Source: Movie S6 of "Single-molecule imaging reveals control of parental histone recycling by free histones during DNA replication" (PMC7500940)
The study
The authors assemble nucleosomes with fluorescent recombinant Xenopus laevis histones on phage lambda DNA, tether single DNA molecules in a microfluidic flow cell, add Xenopus egg extracts and follow the histones by TIRF microscopy before and during replication.

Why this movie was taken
It belongs to a set, one movie per labelled histone (H2A, H2B, H3 at two positions, H4), filmed during DNA licensing in high-speed supernatant (HSS), the step before replication is started. Here the label is Alexa Fluor 647 on histone H3 (H3-T80C), shown in yellow. There are no cells; the DNA is held stretched by both ends (about 70% of full length) and is not itself displayed. Single panel. Imaging covers 3-14 min of HSS incubation, one frame about every 11 s; 1 s of movie is 2.8 min of real time. Scale bar 2 µm.

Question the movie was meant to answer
How do the position and brightness of labelled H3 along the DNA behave over time in the licensing extract?

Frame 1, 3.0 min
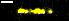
The system is a single chromatin fibre: phage lambda DNA wrapped around histone octamers and tethered at both ends in Xenopus egg extract. Each nucleosome holds an H3–H4 tetramer flanked by two H2A–H2B dimers. In HSS, ORC, Cdc6 and Cdt1 normally load MCM2–7 helicases onto the DNA, but without further factors these do not fire. Any change in H3 here should therefore occur without replication forks. The extract also contains histone chaperones and remodelers that could slide, evict or exchange histones, along with unlabelled histones that could replace labelled ones. The experiment asks whether H3, from the nucleosome's stable core, keeps its place and number: sliding would shift signal along the DNA, whereas eviction would dim it in place, as would photobleaching.

After 3 min in extract, the fibre still carries abundant H3, in two long tracts and a smaller focus across nearly 6 µm. Lambda DNA at this stretch should span about 11 µm, so part of it probably carries little labelled H3, although its ends are unseen. Each tract probably contains many nucleosomes too close together to resolve, and their near-saturated display could hide early losses. Events before 3 min were not filmed, so this is not necessarily the starting load.

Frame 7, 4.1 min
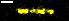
Labelled H3 is now thinning locally while most of the fibre keeps its load. The central tract's flank nearest the long end tract stays continuous with its neighbour until about 3.6 min, then weakens and separates, leaving a faint, patchy cluster by 4.1 min. The "single" central tract therefore probably held at least two nucleosome clusters, merged by the saturated display.

The cluster dims roughly in place rather than travelling along the DNA, which fits loss of labelled H3 better than long-range sliding. Histone chaperones or remodelers may be evicting H3–H4 or exchanging it for unlabelled histones. Bleaching of a few dyes, or this DNA segment moving briefly in the TIRF field, could look the same, and one minute is too short to decide.

The end tract holds its position and apparent brightness, although saturation could hide losses. The small focus looks somewhat broader, but it fluctuates between frames, so this is not clear evidence of H3 gain or spreading.

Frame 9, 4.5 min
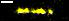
The fibre regains H3 signal where it had seemed to lose it, so the dimming at 4.1 min was at least partly reversible. By 4.3 min the patchy cluster has rejoined the central tract, and it is still joined at 4.5 min. This corrects my earlier leaning toward H3 loss: eviction or bleaching would not normally reverse in 11 s, and the extract should offer little free labelled H3 to refill the site. More likely, the nucleosomes stayed on the DNA while this segment moved within the TIRF field, since DNA held at 70% extension can still fluctuate, or some dyes blinked.

The small focus becomes compact again, so its broadening was not H3 spreading. The end tract now shows a shallow dip between two lobes in both new frames. It may contain two nucleosome clusters, with local loss possible but unproven. Overall, the H3 tracts keep their order and approximate positions, with no sign of long-range sliding.

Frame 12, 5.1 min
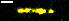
The chromatin fibre shows no clear net loss or movement of H3 over these 30 seconds. The weak cluster beside the central tract changes again: it is fully merged at 4.7 min, patchy at 4.9 min, and a small separate focus at 5.1 min, in roughly the same place on the DNA. This second separation, after the earlier recovery, strengthens the case for a sparsely loaded stretch whose few labelled H3s cross the display's visibility limit as the DNA fluctuates or dyes blink. Slow eviction of some H3 underneath this flicker is still possible, and would show as a cluster that stops recovering.

The end tract keeps its two lobes, with a dip that varies but does not deepen steadily, which fits two neighbouring nucleosome clusters better than progressive loss between them. A faint bridge toward the weak cluster at 5.1 min appears in one frame only, so it is not evidence of sliding. The far focus changes shape but persists, as expected if H3–H4 tetramers stay bound.

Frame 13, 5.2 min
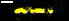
The whole chromatin fibre shifts along its axis in one 11 s step, carrying its H3 with it. All H3 clusters move the same way, by roughly 0.4–0.5 µm for the end tract but only about 0.1–0.2 µm for the far focus, and their order is kept. Remodelers slide individual nucleosomes, so they would be unlikely to move so many together this fast. More likely, the DNA itself fluctuated or its tension changed between its tethers. Stage drift may contribute, but alone would move every cluster equally.

If the DNA moved, the end tract probably lies some way from its nearest tether, with sparsely labelled DNA beyond it.

The weak cluster has moved with its neighbours and rejoined the central tract, so its separation at 5.1 min was again not lasting H3 loss. The end tract's two lobes are bent and largely fused, fitting a flexing fibre. No net H3 loss is evident, though saturation could still hide a small one.

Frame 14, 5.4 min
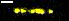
The H3 on the end tract resolves into two separate nucleosome clusters about 1 µm apart, in place of the bent, fused band at 5.2 min. This supports the earlier reading of two neighbouring clusters. The DNA between them probably carries few labelled H3s, and some may have been evicted or bleached. The gap is clearer than the earlier dips, but after the weak cluster's repeated recoveries, one frame cannot establish loss.

The fibre largely keeps its shifted position, with cluster order unchanged, so the 5.2 min movement was not a fluctuation that reversed within 11 s. A lasting change in tension or tethering, or drift, is now somewhat more likely. The weak cluster remains attached to the central tract, although a shallow notch marks it out.

Several clusters look narrower together, including the far focus. That could mean gradual H3 loss or bleaching, but also a straighter, less mobile fibre or a small focus change. All the main clusters persist.

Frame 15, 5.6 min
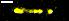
The DNA between the outer clusters appears to stretch and relax unevenly, carrying its H3 with it. The inner cluster of the end tract, the weak cluster and the central tract all shift about 0.3-0.4 µm toward the fibre's end-tract side, while the outermost cluster barely moves and the far focus shifts only about 0.1 µm. Such unequal movement cannot be stage drift alone. For nucleosomes to slide this far, they would have to cross over 1 kb in 11 s together, much faster than remodelers normally work, so thermal or tension-driven motion of the DNA is more likely.

The two end clusters have merged again, so the gap at 5.4 min mostly reflected their changing spacing rather than H3 loss between them. The weak cluster dims again and a faint trail now links it to the end tract, probably sparse H3 or motion blur. The central tract is slimmer, which could mean some eviction or bleaching, but a single frame cannot separate these from fluctuation. The far focus keeps its H3.

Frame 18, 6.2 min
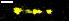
The end tract now gathers its H3 into a shorter, rounder patch, the most lasting change of this interval. Its inner flank tapers at 5.8 min and has largely withdrawn by 6.0 min, leaving only a small spur, and stays short at 6.2 min while the outer edge barely moves. As the flank fades, the remaining patch becomes broader across the fibre and slightly brighter overall. The two nucleosome clusters therefore more probably drew together, as the DNA between them slackened, than lost their H3. The display is saturated, so some eviction, exchange or bleaching at the inner cluster cannot be excluded.

The weak cluster brightens at 5.8 min, shrinks to a spot at 6.0 min, then reappears as a faint streak toward the end tract. Its H3 therefore still flickers rather than steadily disappearing, and the streak probably reflects DNA motion or sparse nucleosomes, not directed sliding. The central tract keeps roughly its length and the far focus persists, so most H3 clusters remain in order.

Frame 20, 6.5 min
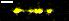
The inner fibre relaxes back toward the far focus, carrying its H3 with it, and no cluster is lost. The weak cluster and central tract both shift about 0.2-0.4 µm that way by 6.4 min and stay there at 6.5 min, while the end tract's outer edge and the far focus barely move. This partly reverses the 5.6 min displacement, as expected if DNA between the tethers stretches and slackens; directed nucleosome sliding would be less likely to reverse in several clusters together.

The weak cluster gathers from a streak into a compact patch, fused with the central tract at 6.4 min and joined by a narrow neck at 6.5 min, so it still recovers rather than steadily losing H3. The end tract regains a short, faint taper on its inner flank, which weakens the case for complete loss there, although some eviction or bleaching remains possible. The central tract's fuller lobe switches sides, probably through DNA motion or dye fluctuation rather than H3 transfer.

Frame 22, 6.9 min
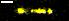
The fibre springs back toward the far focus, returning its H3 clusters to about where they lay before 5.2 min. Between 6.7 and 6.9 min the end tract moves about 0.6 µm, the weak cluster and the central tract's far edge about 0.4 µm, and the far focus hardly at all; the two tracts' edges then lie within about 0.1 µm of their earlier positions. The displaced state therefore began in one step, lasted about 1.7 min and ended in another. A temporary contact that caught and released the DNA, on the surface or through extract proteins, is a reasonable guess. The graded motion rules out drift alone, and nucleosome sliding would be unlikely to restore several positions together.

The end tract looks smaller at 6.7 min, with only faint haze on its inner flank, but regains a broad patch at 6.9 min, arguing against wholesale H3 eviction. It is still shorter than before 5.2 min. The weak cluster splits into two faint spots at 6.7 min; one then probably merges with the lengthened central tract, leaving the other compact, so it may hold two small nucleosome groups. Gradual H3 loss remains unproven.

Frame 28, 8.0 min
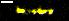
The chromatin fibre keeps its H3 clusters in order while the DNA between them stretches and slackens. The clearest case is the central tract and far focus: a faint bridge joins them at 7.1 min, a gap of about 0.5-0.7 µm opens at 7.3 and 7.8 min, and a narrow neck joins them at 8.0 min. At 8.0 min the central tract's far edge has moved about 0.35 µm outward in one step, so the neck probably reflects clusters coming within the optical resolution, not H3 spreading onto the linker.

The end tract alternates between round and elongated, reaching about 1.5 µm at 7.1 and 7.7 min. Its shortening at 6.2 min was therefore partly reversible, which favours DNA motion over wholesale H3 loss, but it has not regained the 1.8 µm it spanned at the start. The weak cluster merges, splits into spots at 7.7 min, then gathers into a patch by 8.0 min. The far focus shrinks at 7.8 min but recovers fully. Modest eviction, exchange or bleaching could still hide beneath saturation.

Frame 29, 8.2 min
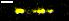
The central tract and far focus separate again within 11 s, so the neck that joined them at 8.0 min was not lasting spread of H3 onto the linker DNA. The central tract's far edge withdraws about 0.3 µm, nearly cancelling its last outward step, while its other edge stays put and only a trace of signal remains in the gap. The DNA carrying that edge probably recoiled, although a few H3s there dimming or blinking would look similar. The end tract shifts about 0.1-0.2 µm outward, away from the other clusters, again fitting uneven stretching of the tethered fibre.

The weak cluster and far focus both become smaller and fainter without moving much, and the faint signal between the weak cluster and end tract nearly disappears. Eviction, exchange or bleaching of some labelled H3 could explain this, and small clusters would reveal it before the saturated tracts do. Both have recovered from similar dips, however, so this becomes evidence of loss only if it persists.

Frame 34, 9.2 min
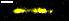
The far focus is now the best candidate for lasting loss of labelled H3. It becomes compact by 8.4 min and then shrinks, from about 1 µm to roughly 0.4 µm at 9.2 min, while its outer end barely moves. This decline is longer and steadier than its earlier dips. Chaperones or remodelers may be evicting or exchanging some H3-H4, though bleaching or a changing height in the TIRF field would look similar. H3 has probably not slid into the central tract: that tract's far edge comes close at 9.0 min but draws back at 9.2 min, leaving the gap.

The weak cluster recovers, joining the central tract at 8.4-8.8 min and forming a broad patch by 9.2 min, so its dimming at 8.2 min was not lasting loss. The end tract lengthens from about 1.5 to 2 µm, its inner flank tapering, and faint signal returns beyond it. That fits stretching DNA and sparse H3 still bound there. All clusters keep their order.

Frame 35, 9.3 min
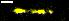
The far focus regains only a small part of its H3 signal, so it remains the best candidate for lasting loss. It lengthens from about 0.4 to 0.7 µm within 11 s, mainly on its inner side, while its outer end stays put, yet its visible signal is still only about 60% of the level it held until 8.0 min. The regained part probably comes from nucleosomes that stayed bound and became visible again as the DNA moved in the TIRF field or dyes blinked, since fresh labelled H3 is unlikely to load this fast. The missing part has now been gone for about a minute, longer than in earlier dips. Eviction or exchange of some H3-H4, bleaching, or a lasting change in the height of this segment could each explain it.

The central tract's far edge withdraws about 0.2-0.3 µm, and the gap to the far focus stays largely dark, giving no sign that H3 crossed between them. Uneven DNA recoil fits, though slight H3 loss at that edge could contribute. The weak cluster becomes thinner but rejoins the central tract by a neck, repeating its reversible flicker. The end tract persists.

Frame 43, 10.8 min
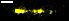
The far focus keeps its reduced H3 load and the central tract dims abruptly at the end, while the end tract largely holds its signal. The far focus shrinks and dims at 10.1-10.3 min, partly recovers at 10.6 min, then dims again in the same place. Its recoveries stop near 60% of its early signal, suggesting that fewer labelled H3s remain beneath the flicker.

A small separate focus appears in the gap between end tract and weak cluster at 9.5-9.9 min, then fades. A few nucleosomes probably sit on this sparsely labelled DNA and briefly come into view; movement of the end tract's inner flank could also carry them there.

The weak cluster stays merged with the central tract until about 10.5 min, then separates into a compact focus by 10.6 min. At 10.8 min the central tract shortens from about 1.5 to 0.9 µm: its far edge withdraws about 0.6 µm and the tract thins without brightening the far focus. The end tract lengthens and brightens in the same step, so fibre-wide bleaching or defocus does not explain the drop. DNA recoil, local height or some H3 loss could. Cluster order is unchanged.

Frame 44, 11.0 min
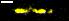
The central tract regains its labelled H3 signal within 11 s, so its abrupt dimming at 10.8 min was mostly not real loss. Its far edge returns outward by about 0.5 µm, undoing the shortening, and the tract is again thick and fused with the weak cluster. The end tract gains about 0.4 µm on its inner flank, and the far focus brightens slightly and widens inward while its outer end stays put.

New labelled H3-H4 would be unlikely to assemble this fast, and sliding would not restore a whole tract at once. More likely the nucleosomes stayed bound while that DNA segment changed height in the TIRF field or recoiled. A fibre-wide change of focus fits less well, because the end tract had not dimmed with the central tract.

The far focus does not share the recovery: it returns to only about half its early signal, as in its other rebounds since 9.2 min. Eviction, exchange or bleaching of some of its H3 is therefore still the likelier reading there. Cluster order is unchanged.

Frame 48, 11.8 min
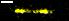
The central tract and weak cluster together lose visible H3 over this interval, by nearly a quarter between 11.2 and 11.8 min and in every successive frame. The weak cluster is the clearest part: a notch separates it from the central tract at 11.6 min, and it breaks into faint, patchy spots by 11.8 min. It has recovered from similar states, so DNA height or blinking could be responsible, but a decline over several frames also fits gradual eviction, exchange or bleaching of H3-H4.

The fibre also keeps moving unevenly. The central tract's far edge moves outward by 11.4 min, draws back slightly at 11.6 min, and lies about 0.3 µm farther out at 11.8 min, while the end tract's outer edge hardly moves. Such reversals fit stretching and slackening DNA better than directed sliding. The end tract's bright inner flank shortens by about 0.3 µm, leaving sparse signal towards the weak cluster, where a few nucleosomes probably remain.

The far focus stays small and is faint again at 11.8 min, so its rise at 11.0 min was only partial and brief. Lasting loss of labelled H3 remains likeliest there. All clusters keep their order.

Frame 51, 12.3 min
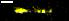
The central tract loses H3 signal locally, making it a strong candidate, with the far focus, for real histone loss. Its far edge withdraws by about 0.5 µm over three steps, and between 12.1 and 12.3 min its continuous band, by then fused with the weak cluster, breaks into two compact foci about 0.8 µm apart with only faint patches on the inner side. The combined signal of the two is now less than half that at 11.2 min, continuing the decline already under way by 11.8 min. The end tract becomes fuller in the same step, so a fibre-wide focus change or uniform bleaching does not explain the drop. Chaperones or remodelers may have evicted or exchanged some H3–H4, leaving the denser nucleosome groups visible. However, this segment could have risen in the TIRF field, and the break itself rests on one frame.

The weak cluster rejoined the central tract before the break, so the inner focus may be either. The far focus brightens at 11.9 min, dims, then recovers, but only around half its early level, so the case for lasting loss there is unchanged. Cluster order shows no clear sliding.

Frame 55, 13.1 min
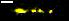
The central tract regains only part of its H3 signal, and only briefly, which strengthens the case for some real loss there. Its two foci elongate and move closer by 12.5 min, and at 12.7 min H3 again forms a nearly continuous, three-lobed band about 2 µm long that includes the weak cluster. Nucleosomes that reappear this fast probably stayed bound while the DNA moved in the TIRF field or dyes blinked. Even then the band carries only about two thirds of its early visible signal.

The band shortens to about 1.3 µm at 12.9 min, then separates into two clusters at 13.1 min, together back to about half that early signal. The one nearer the end tract is probably the weak cluster, now compact and at least as bright as its neighbour. Reversible flicker thus rides on a lower level than before 11.8 min. Eviction or exchange of H3-H4 would do this, as would bleaching or a lasting change in this segment's height.

The far focus changes shape and persists in place, at about half its early signal. The end tract keeps its H3, and cluster order gives no sign of long-range sliding.

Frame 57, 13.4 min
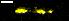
The weak cluster gives up most of its separate H3 signal as the central tract regains signal, probably because the DNA between the outer clusters moved. By 13.3 min the weak cluster is patchy, shifted about 0.1-0.2 µm toward the central tract and bridged to it. At 13.4 min its former place holds only a faint haze, while the central tract is brighter and about 1.5 µm long, its far edge well further out. The end tract and far focus stay put, so drift alone cannot explain this.

The weak cluster's nucleosomes may now be unresolved within the central tract, as in earlier mergers. Alternatively, they dimmed in place through blinking, DNA height, eviction, exchange or bleaching while the central tract recovered independently. Saturation prevents an H3 count that would decide between these. The combined signal of the two rises only slightly, to a little under 60% of its early level, so the central tract's brightening redistributes or reveals some H3 without undoing the drop since 11.8 min. All three other clusters keep their order.

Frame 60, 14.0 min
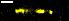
The fibre ends the licensing recording with its three main H3 clusters still bound and in order, but with about a third less visible H3 than at 3 min. The weak cluster's former place regains signal at 13.8 min, when the central tract extends about 0.5 µm toward the end tract, and most of that extension fades by 14.0 min. Some nucleosomes there probably remained on the DNA, brightening and dimming as it moved or dyes blinked. The far focus likewise shrinks to about 0.35 µm at 13.6 min, then partly recovers.

The loss is uneven. Over the last minute the far focus carries about half its early signal and the central tract with its weak flank a little over half, while the end tract has lost only about 15%, although saturation would hide losses there most. The end tract also thins in the last frames, leaving a dim patch beyond its inner flank.

Over 11 min, H3 shows no sustained long-range sliding. Most of it stays, as expected for H3–H4 tetramers without replication forks, but local drops that did not recover suggest that some was evicted, exchanged or bleached.

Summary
This chromatin fibre is phage lambda DNA wrapped around histone octamers and tethered at both ends. In HSS, MCM2–7 is normally loaded without firing, so H3 should change only through chaperones, remodelers, DNA motion or dye behaviour, not forks. At 3.0 min, labelled H3 occupied an end tract, a central tract with a weakly loaded flank, and a far focus. From 4.1 min, that flank repeatedly faded and recovered. At 5.2 min the end and central tracts shifted together by unequal amounts, and at 6.9 min they sprang back; the end tract split and bunched meanwhile. The far focus lost about half its signal between 8.2 and 9.2 min and never regained it. The central tract dimmed reversibly at 10.8 min, but with its flank fell by nearly half after 11.2 min and recovered only partly at 12.7 min. At 14.0 min three main clusters remained in order, with about a third less visible H3.

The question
For position the answer is fairly clear: H3 shows no sustained long-range sliding. The far focus stays near its starting place (3.0, 8.0, 14.0 min), and cluster order holds throughout. Shifts of up to about 0.6 µm move neighbours together and often reverse, as expected if H3 rides on moving DNA; sliding of a few hundred base pairs would be unresolved. For brightness, most H3 stays but not all: about two thirds of the visible signal remains at the end. The far focus and central tract drop locally and at different times (about 9 and 12 min), while the end tract hardly changes, which uniform bleaching would not readily give; saturation may, however, hide loss in the end tract. In the companion movies, over the same 11 min, labelled H4 and H3-K36C keep about 70-75% of their visible signal, whereas H2A and H2B keep about 11% and 4%. H2B carries the same dye as this H3, so if imaging was alike that dye survives well enough to show H3 persisting. H3–H4 therefore appears far more stable than H2A–H2B. One saturated molecule cannot divide the remaining H3 loss between eviction, exchange, bleaching and DNA height.

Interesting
1. The fibre moves unequally along its length, jumping at 5.2 min, returning at 6.9 min, then shifting outward at the end tract again by 8.4 min, after which that tract's outer edge stays within about 0.1-0.2 µm. A temporary surface or protein contact could catch and release DNA. The later steadiness could reflect unlabelled nucleosomes: the authors report that the extract assembles them on this DNA, and nucleosome formation removes slack from doubly tethered DNA in extract [PMC8056035]. The motion is clear, its cause a guess. Imaging DNA and both tethers, in histone-depleted versus normal HSS, would test it.

2. Reversible flicker and lasting loss occur on the same fibre. The weak flank flickers within 11-20 s, probably because few nucleosomes sit near the display threshold, whereas the far focus and central tract settle at lower levels. Raw intensities, photobleaching-step counts and a DNA label would separate height, blinking and histone loss.

3. H3 lies in clusters separated by poorly labelled gaps, where a small focus showed briefly at 9.5-9.9 min. Reconstituted lambda chromatin is known to form uneven nucleosome clusters [PMC9481575], so this may come from assembly, or some H3 could have left before 3 min. Imaging many orientation-marked fibres before and during HSS would test whether the same sites recur.

